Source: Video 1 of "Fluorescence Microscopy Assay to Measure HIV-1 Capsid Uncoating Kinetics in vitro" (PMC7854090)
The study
The authors describe a single-particle TIRF microscopy assay for following the HIV-1 capsid in vitro. Non-infectious virus-like particles, made in HEK-293T cells, are biotinylated and captured on a streptavidin-coated coverslip in a microfluidic channel. No cells are filmed.

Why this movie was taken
It shows a typical run over the complete field of view (1,024 x 1,024 pixels; about 89 x 89 µm according to the microscope set-up). A solution containing the pore-forming protein PFO, which permeabilizes the viral membrane, and AF568-labelled cyclophilin A (CypA) is flowed in as imaging starts. Left panel: GFP, a soluble content marker loaded into the particles. Middle: AF568-CypA, which binds weakly and reversibly to the outside of the capsid ("CypA paint"). Right: merge, GFP green and AF568 red. Images were acquired at 1 frame per second; no clock or scale bar is visible in the frames supplied, and the total duration is not stated for this movie.

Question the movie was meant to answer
How do the GFP and AF568-CypA signals at individual particles and across the field change over time after the solution is added?

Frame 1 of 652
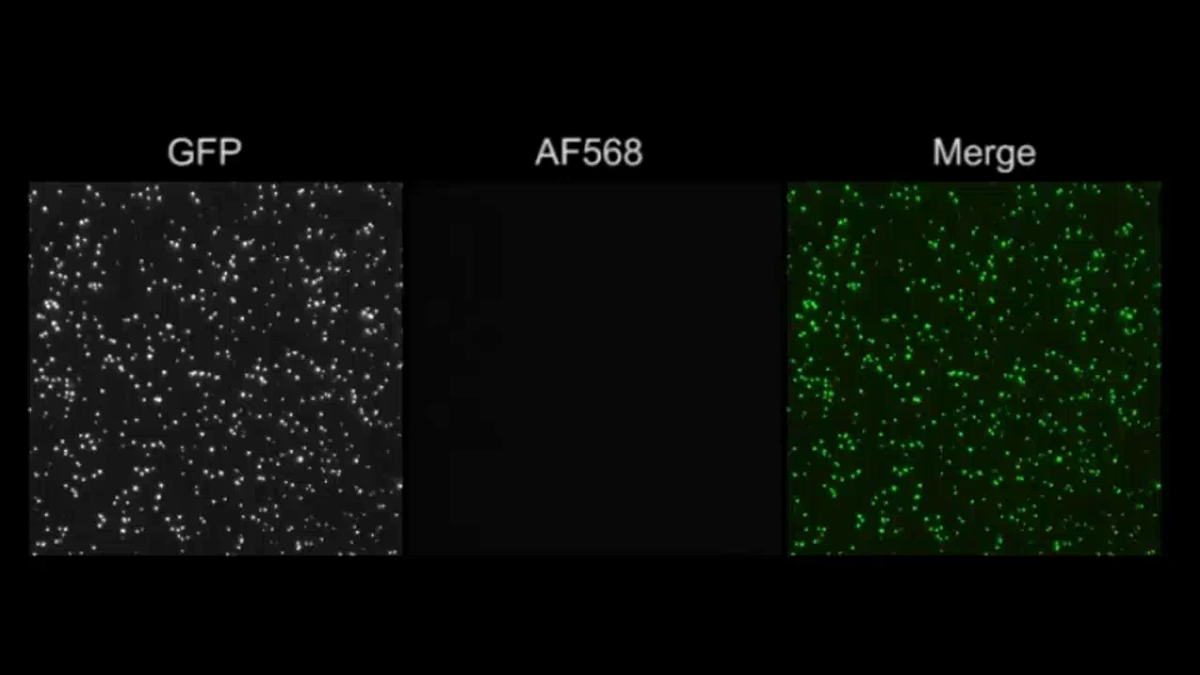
Each GFP spot is most likely a single HIV-like particle tethered to the glass: a cholesterol-rich lipid envelope around a capsid, the closed shell of CA protein hexamers and pentamers that in infection shelters the viral genome. In particles of this kind, viral protease frees GFP during maturation. Most of it ends up between envelope and capsid, and a small share can be trapped inside a closed capsid. PFO binds membrane cholesterol and assembles into pores wide enough for proteins but too narrow for a capsid. Opening the envelope should therefore release the outer GFP and admit CypA, which binds exposed loops on CA and exchanges rapidly, so its signal reports how much CA lattice remains. Any trapped GFP should escape only when the capsid itself first opens, so the two signals together can separate capsid opening from lattice loss.

At this moment the envelopes appear intact. Hundreds of particles hold their GFP, with brightness varying between them, probably because GFP loading differs and some spots are clustered particles. AF568-CypA is undetectable both on particles and as solution haze, so the reagent has probably not yet reached the field. The darkness therefore says nothing about whether capsids are present: they are still sealed away and unpainted.

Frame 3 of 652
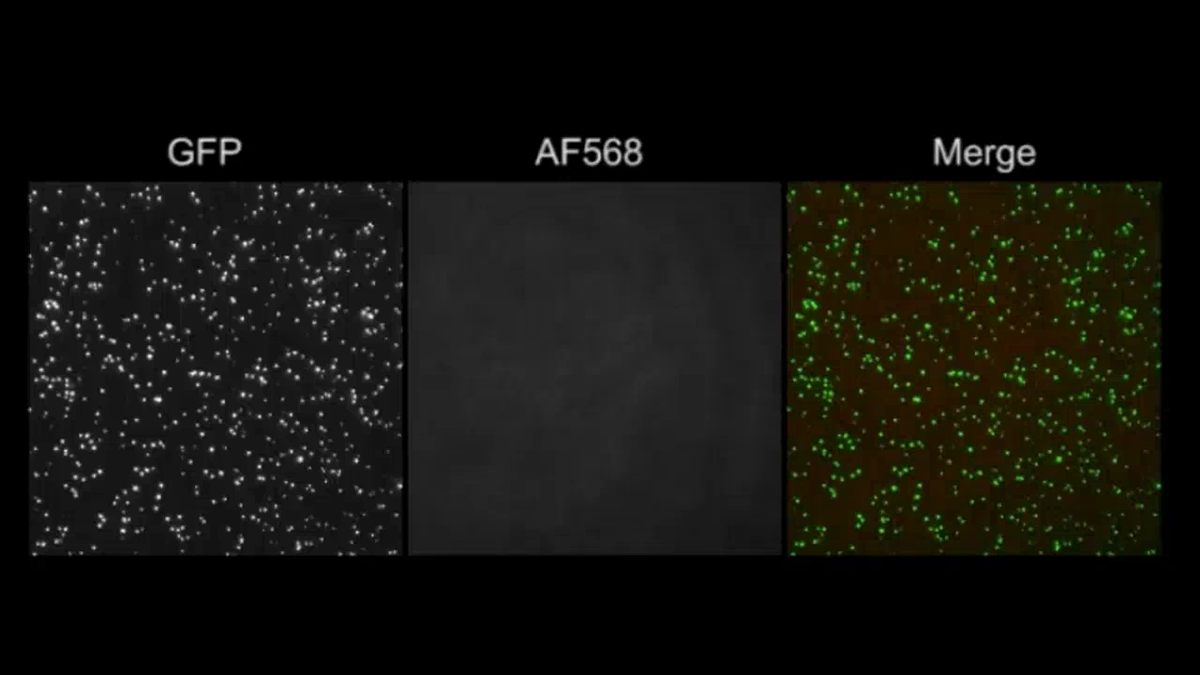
AF568-CypA has now reached the particles but not their capsids. Its signal rises from nothing to a diffuse haze over the whole field within two frames, as expected if free CypA has washed into the thin layer of fluid lit by TIRF above the glass. A change in illumination could also lift the background, but arrival of the flowed-in solution is the simpler explanation.

No CypA spots stand out at the GFP particles, and the particles keep their GFP with no clear loss. Both observations fit envelopes that still exclude CypA and retain their contents. PFO is unlabelled but came in the same solution, so it is probably starting to bind membrane cholesterol. Its monomers must still gather on each membrane and insert as a pore, so reagent arrival should precede permeabilization, probably by a different delay at each particle. The haze gives a rough start time for that wait, and any capsid-bound CypA must later stand out above it.

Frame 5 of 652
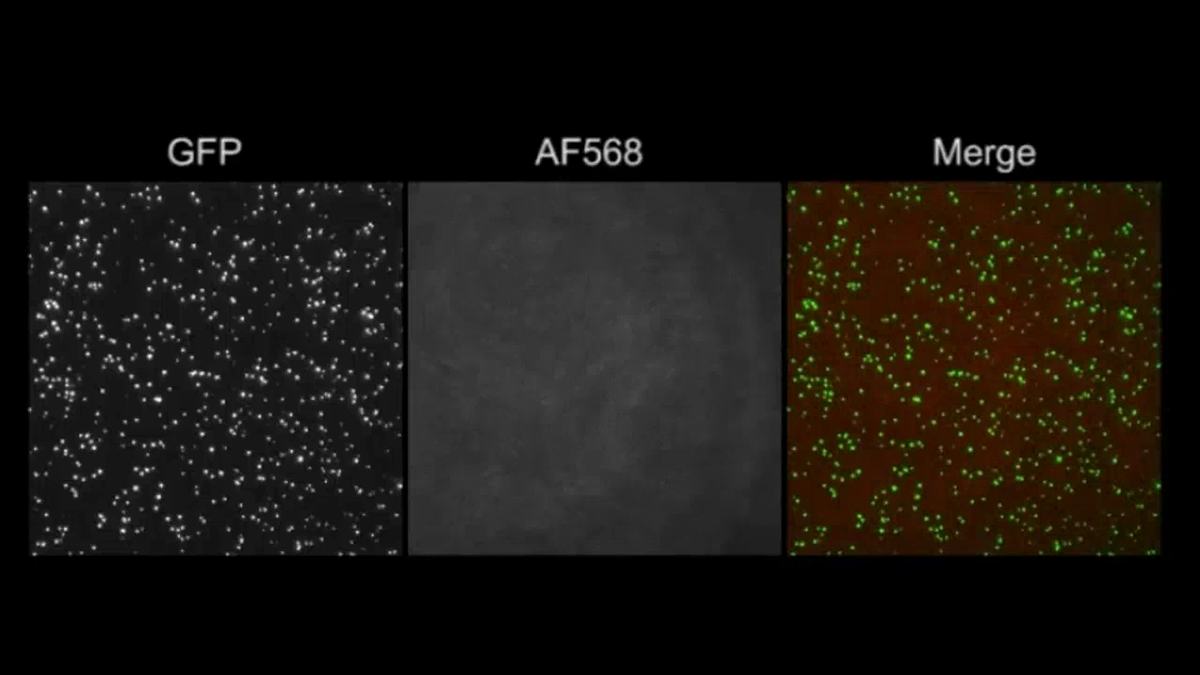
Free CypA is still building up around the particles, so the fluid at the glass is still being exchanged. The AF568-CypA haze climbs further over these two frames, after its first appearance by frame 3. A progressive climb fits solution washing in better than a single step in illumination. In laminar channel flow, fluid next to the wall moves slowest and is renewed partly by diffusion, so concentration there usually ramps up rather than jumps. Unlabelled PFO is probably rising on a similar ramp, which blurs the start of its exposure by a few seconds.

The envelopes still appear to be closed. The particles keep their GFP with no clear loss, and the haze's faint, broad unevenness does not resolve into CypA spots matching them. PFO may already be binding cholesterol and assembling, but nothing here shows a working pore. A few dim CypA-painted capsids could still be hidden by the brighter background, although the retained GFP argues against widespread permeabilization.

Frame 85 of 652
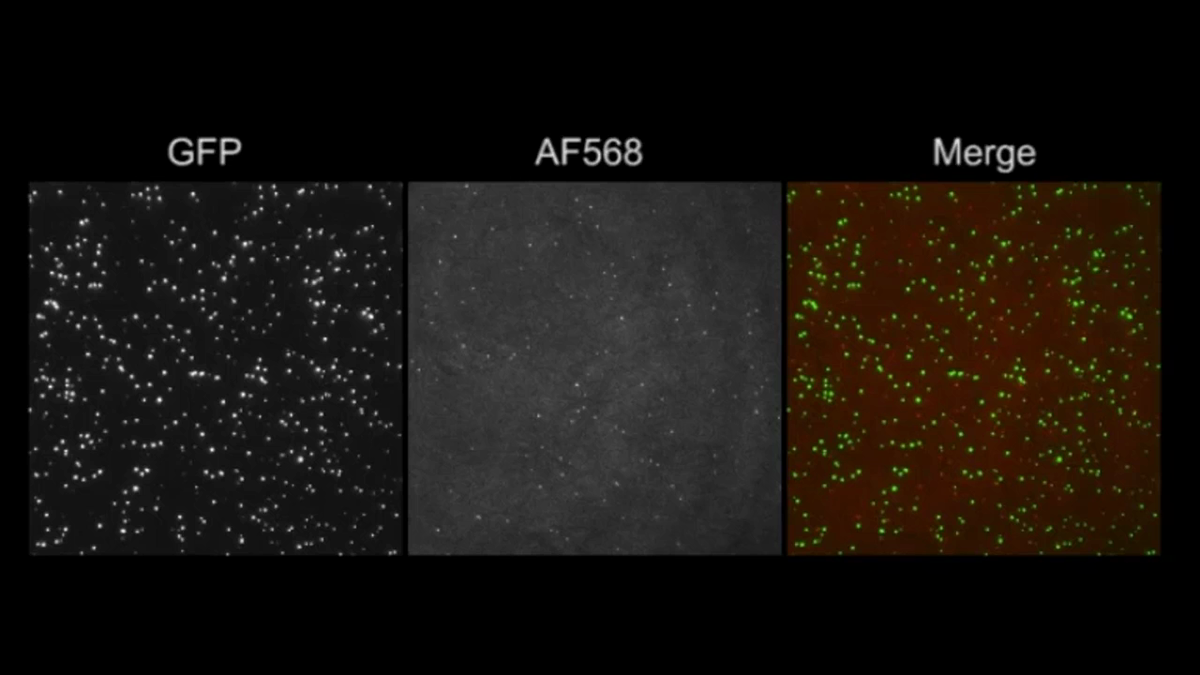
PFO is now opening the envelopes one particle at a time. The first GFP spots drop out at about frame 17, and by this frame roughly a quarter have gone dark or nearly so while neighbours stay bright. Each loss is a single step completed within about two seconds. The first CypA spots stand out around frames 23–25, some twenty seconds after the reagent arrived, and about a hundred are visible by frame 85. They sit where GFP has just been lost, their paint appearing within seconds of the step, as expected if one pore lets GFP out and CypA in to the exposed CA lattice. Photobleaching would dim all particles together, and detachment would not leave a CypA-binding structure behind.

The CypA haze overshoots slightly around frame 11 and is level from about frame 23, so supply no longer sets the pace. Openings are rare at first and then more frequent, as expected if PFO must gather several monomers before a pore works; the remaining spread probably reflects chance in assembly and insertion. Most particles are still sealed. Only about two thirds of the opened particles carry CypA, perhaps because some capsids are absent, defective, already disassembled or too dim against the haze.

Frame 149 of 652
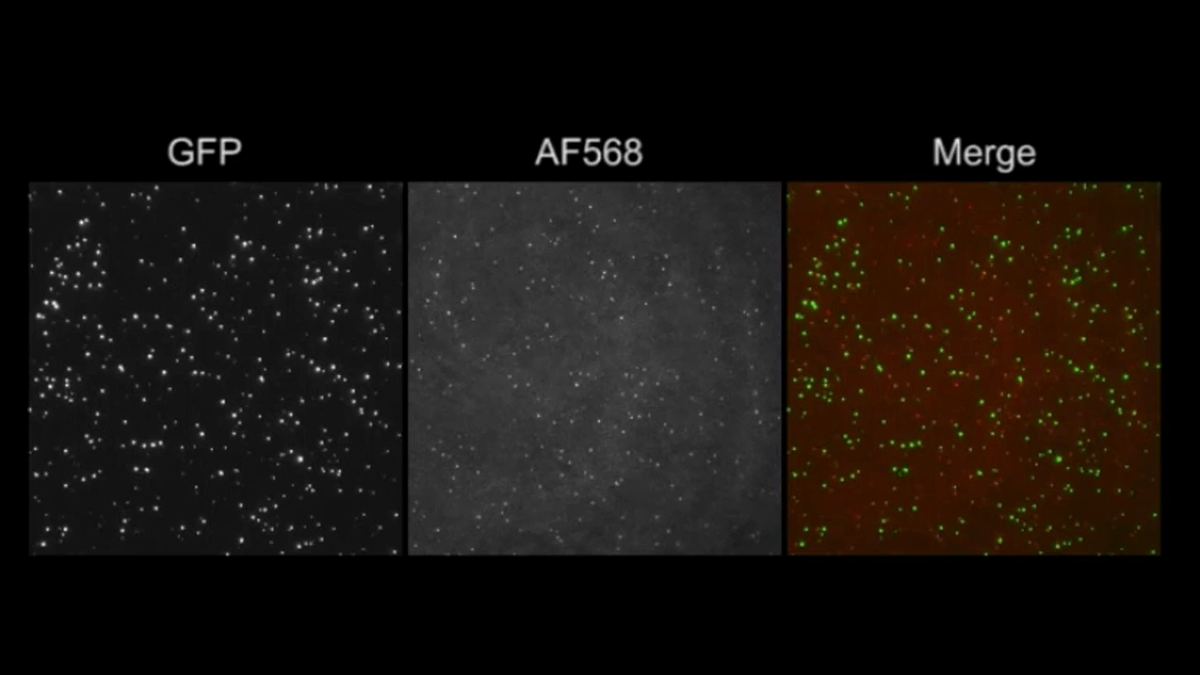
PFO keeps opening envelopes across the whole field, and the capsids inside are being painted as they become accessible. GFP spots thin out steadily over this minute, by about a third, with no synchronized burst. Within tight clusters, one particle goes dark while its neighbour stays bright, so particles bathed in the same solution open at different times. With the CypA haze level, this fits chance in pore formation on each membrane better than uneven delivery. Survivors remain bright, so bleaching cannot explain most of the loss.

CypA spots roughly double, almost all at particles that have lost GFP rather than at sealed ones. Capsids are therefore being exposed faster than painted lattice is lost. The net gain hides some turnover: about a fifth of the newly painted particles that can be followed lose most of their CypA again within the minute, consistent with lattices that fall apart soon after exposure. About a third of the envelopes that open leave a faint GFP remnant behind a single large drop, nearly always with CypA at the same site. That fits GFP trapped in a closed capsid, although an unresolved sealed neighbour could mimic any one case.

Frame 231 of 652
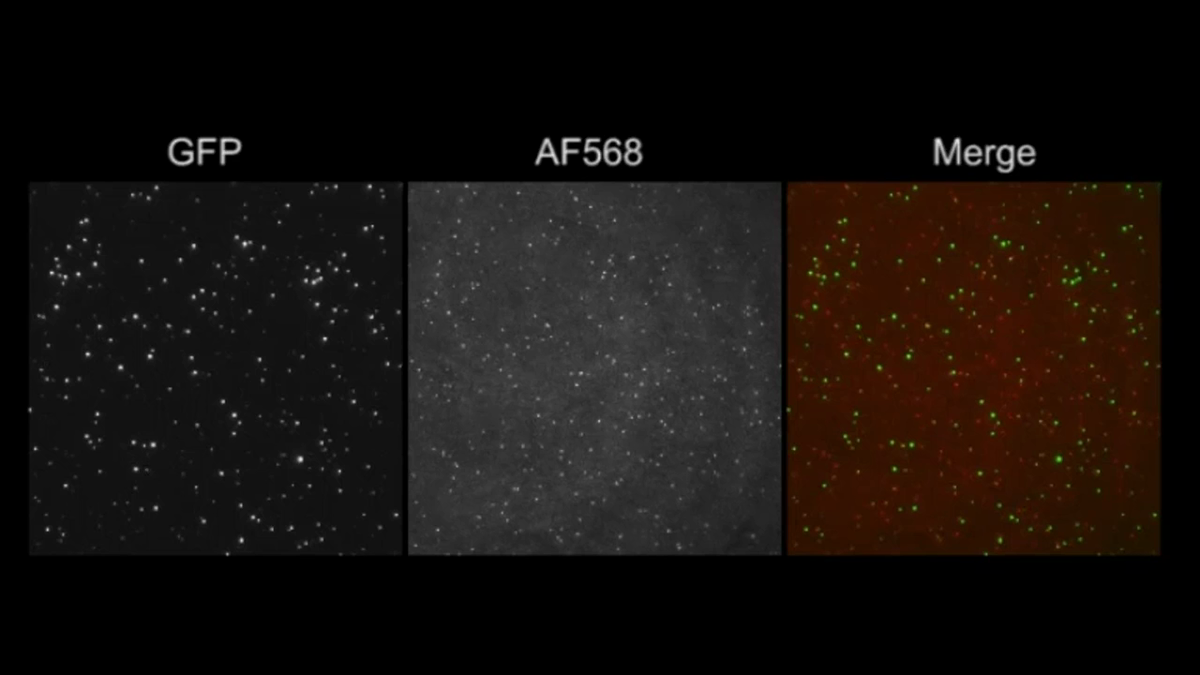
PFO is still opening envelopes one by one, and the pool of sealed particles keeps shrinking. Over about 80 seconds, somewhat more than 40% of the bright GFP spots are lost. In one close row of four, all stay bright for most of the interval before individual members fade near its end. This continuing, scattered loss fits each membrane having its own chance of completing a pore.

Some particles go from bright to faint rather than disappearing. Those faint remnants cannot be poorly loaded, sealed particles. They fit GFP held inside a closed capsid after the outer pool has escaped, and nearly all of them carry CypA, although an unresolved neighbour could also leave a dim spot.

CypA spots become more numerous and clearer above a steady haze, so newly exposed capsids still outnumber those losing their paint. The two fates are already separating. About a quarter of the newly painted particles that can be followed lose most of their CypA before the interval ends. Remnants that keep trapped GFP hold their CypA steadily, indicating that those capsids keep a substantial CA lattice for over a minute. CypA binds too briefly to leave a lasting mark otherwise. Lattice persistence alone does not prove that a capsid is closed.

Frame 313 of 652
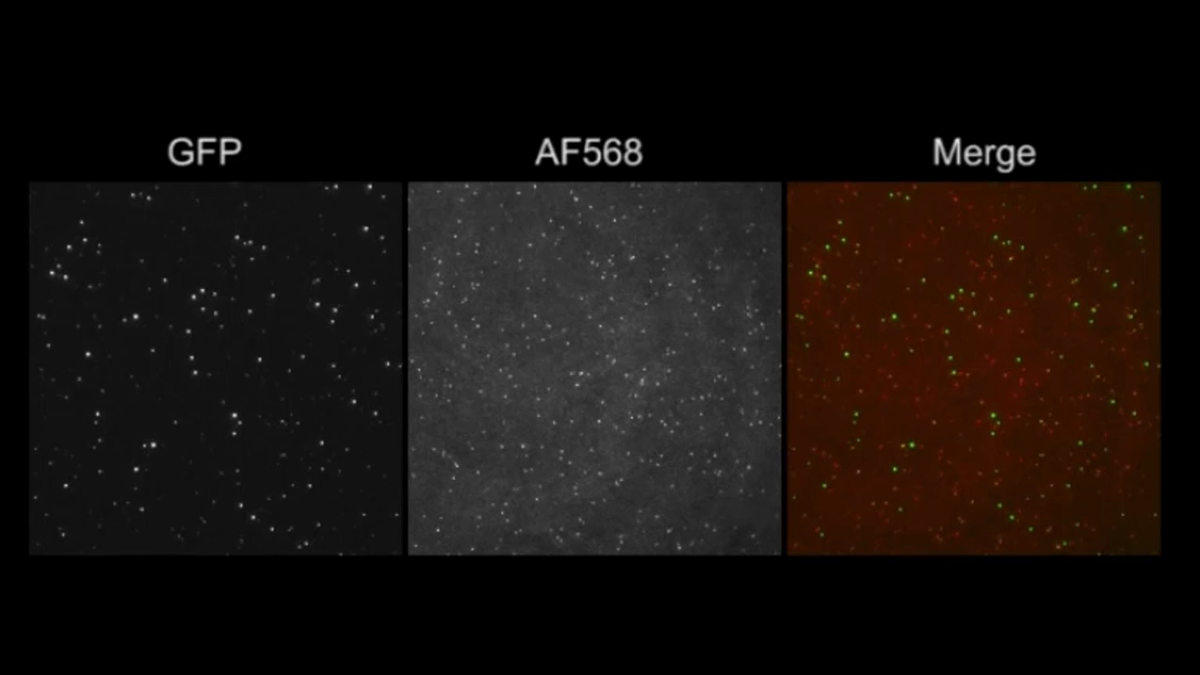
PFO keeps working through the sealed particles at a similar fractional pace: nearly half of the remaining bright GFP spots are lost in about 80 seconds, much as before. Because fewer are left, the number opening falls. A steady chance per particle fits a largely rate-limiting step, probably assembly or insertion of the first working pore.

Once an envelope opens, its contents leave quickly. One of the brightest particles keeps its GFP until about frame 245 and has lost nearly all of it by frame 247. Such a drop suggests one shared compartment rather than a cluster of separate particles; because almost no CypA appears there, detachment or a particle without a stable capsid is possible. Another particle falls from bright to faint at about frame 275, gains bright CypA within a few seconds, and keeps both signals to the end. Exposure of lattice at the same moment strengthens the case for some GFP trapped in a closed capsid.

CypA spots rise modestly above the steady haze, many at unchanged positions. Newly exposed capsids therefore still slightly outnumber those losing lattice, and many exposed capsids retain substantial CA for minutes. Some older remnants lose their trapped GFP in this interval, so a few capsids are probably beginning to open.

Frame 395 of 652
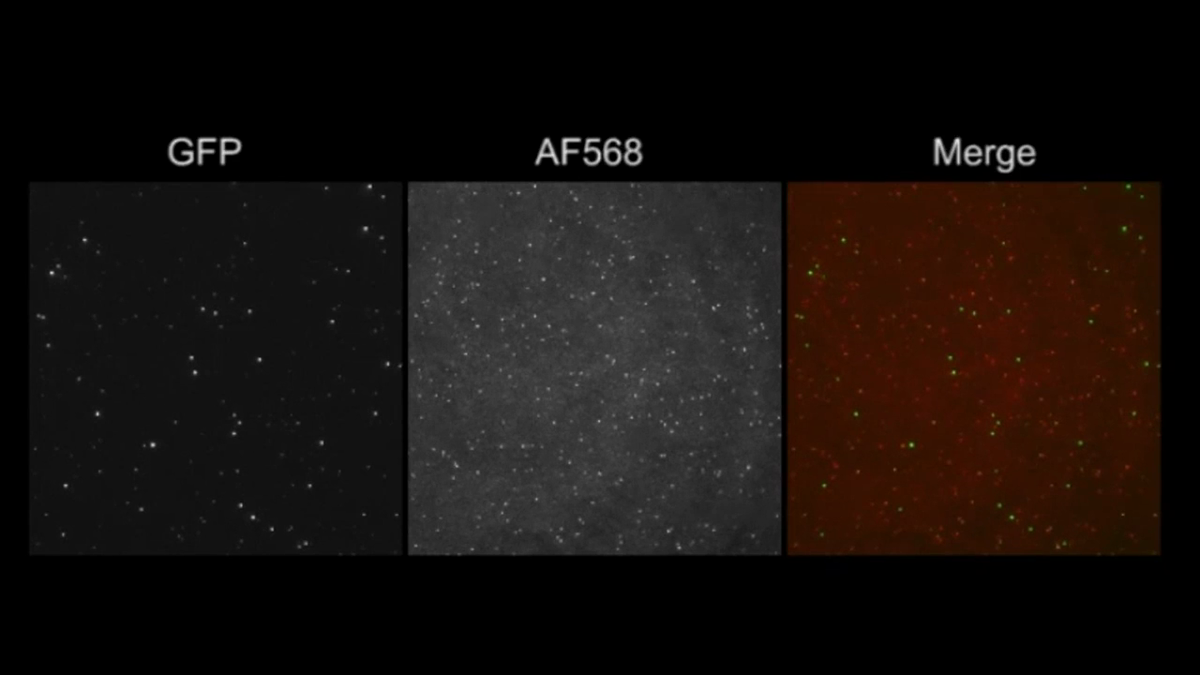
PFO is still opening envelopes independently, and only a minority of the original particles remain sealed. Roughly half of the remaining bright GFP spots are lost in about 80 seconds, close to the earlier fractional pace. In one row of four, single members go dark at different times after frame 340, leaving one weak spot by frame 395. Sharing the same fluid does not synchronize neighbours, again pointing to chance pore completion on each membrane.

A bright particle below the close pair near the field's centre holds its GFP until about frame 375, then falls in one step to about a third and stays there, while CypA rises at the same site within seconds. Another drops at about frame 351 and stays faint for some 40 seconds, again with new CypA. Both fit loss of the outer GFP around a capsid that stays closed, though an unresolved neighbour could add to the remnant.

CypA spots show no clear net change above the steady haze, but this is a balance between two processes. Particles that keep trapped GFP keep their CypA. Others lose the trapped GFP in this interval, and their CypA is typically weaker by its end, as expected when capsids open and shed CA. New exposure from the dwindling sealed pool roughly offsets that loss.

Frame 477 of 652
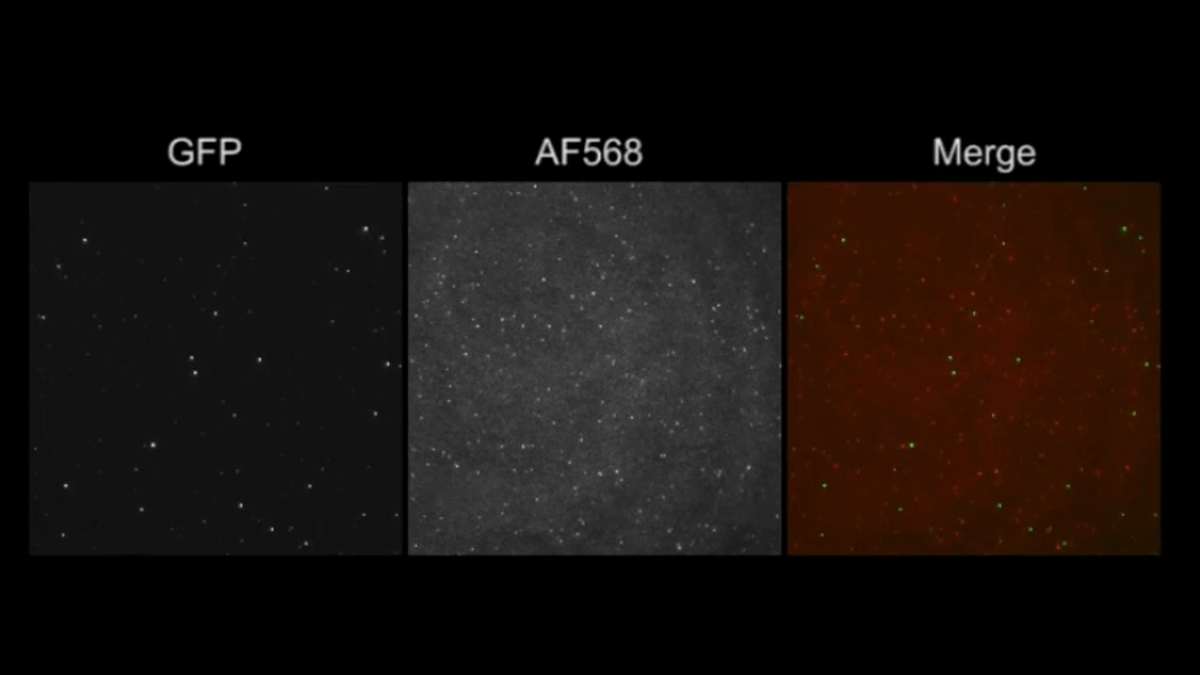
The balance at the capsids now tips toward loss. CypA spots become fewer and dimmer above a steady haze, whereas earlier they rose and then held. Two sources of exposure and loss have changed places: fewer envelopes open, while capsids exposed earlier open in numbers, so that the pool of faint GFP remnants roughly halves. Particles that keep trapped GFP keep their CypA through the same period, and those that have lost it fade. That contrast argues against dye bleaching, focus drift or falling CypA supply, and points to loss of CA lattice after capsid opening. Many painted capsids still persist at unchanged positions, so lattice loss is far from synchronized.

PFO still opens the remaining envelopes singly, and perhaps 40% of the bright GFP spots are lost. In one tight trio, all members hold GFP through frame 450; one is gone by 463 and a second by 477, neither leaving a clear CypA spot. The third is the particle below the central pair that kept only part of its GFP after its earlier drop, and it still carries GFP and CypA together. Another particle falls to faint in one step near frame 463 and gains CypA at once, compatible with newly exposed, trapped GFP. The bright survivors are probably still sealed.

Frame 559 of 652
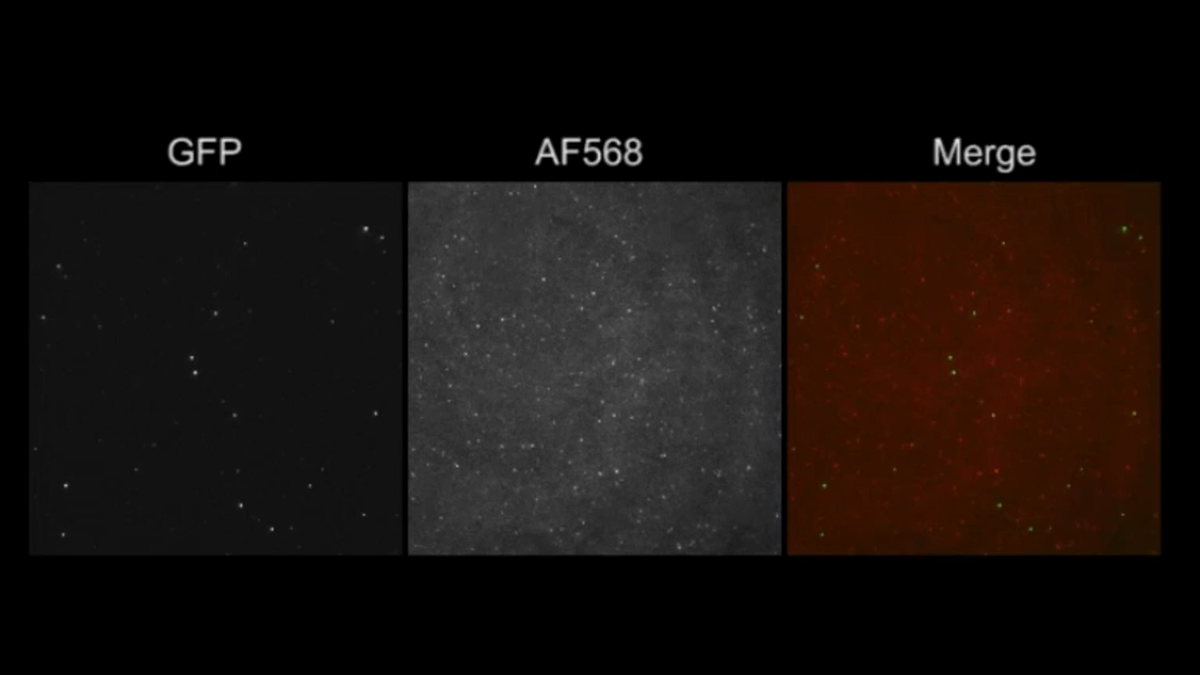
Loss of CA lattice is now clearly outpacing exposure of new capsids. CypA spots thin out and dim progressively across the field above a steady haze, extending the earlier decline, and the remaining faint GFP remnants roughly halve again. A minority of painted capsids persist in place, some having lasted minutes, so capsid stability evidently varies widely. Because the spots fade at different times, the surviving GFP particles stay sharp and capsids that retain trapped GFP keep their paint, scattered disassembly is more likely than focus drift or a fall in CypA supply.

PFO still opens the few sealed particles singly, with perhaps a third of the bright GFP spots lost. One very bright particle holds its GFP until about frame 515, then loses most of it in one step. CypA was already present at this site but doubles at that step, so a second capsid was probably exposed beside one painted earlier; a faint GFP remnant may be trapped inside. A cleaner case opens at about frame 511: its GFP goes from bright to almost nothing and a CypA spot appears where there was none, directly supporting envelope opening followed by painting. Another particle goes dark near frame 483 without any CypA, perhaps because it lacks a stable capsid or detached.

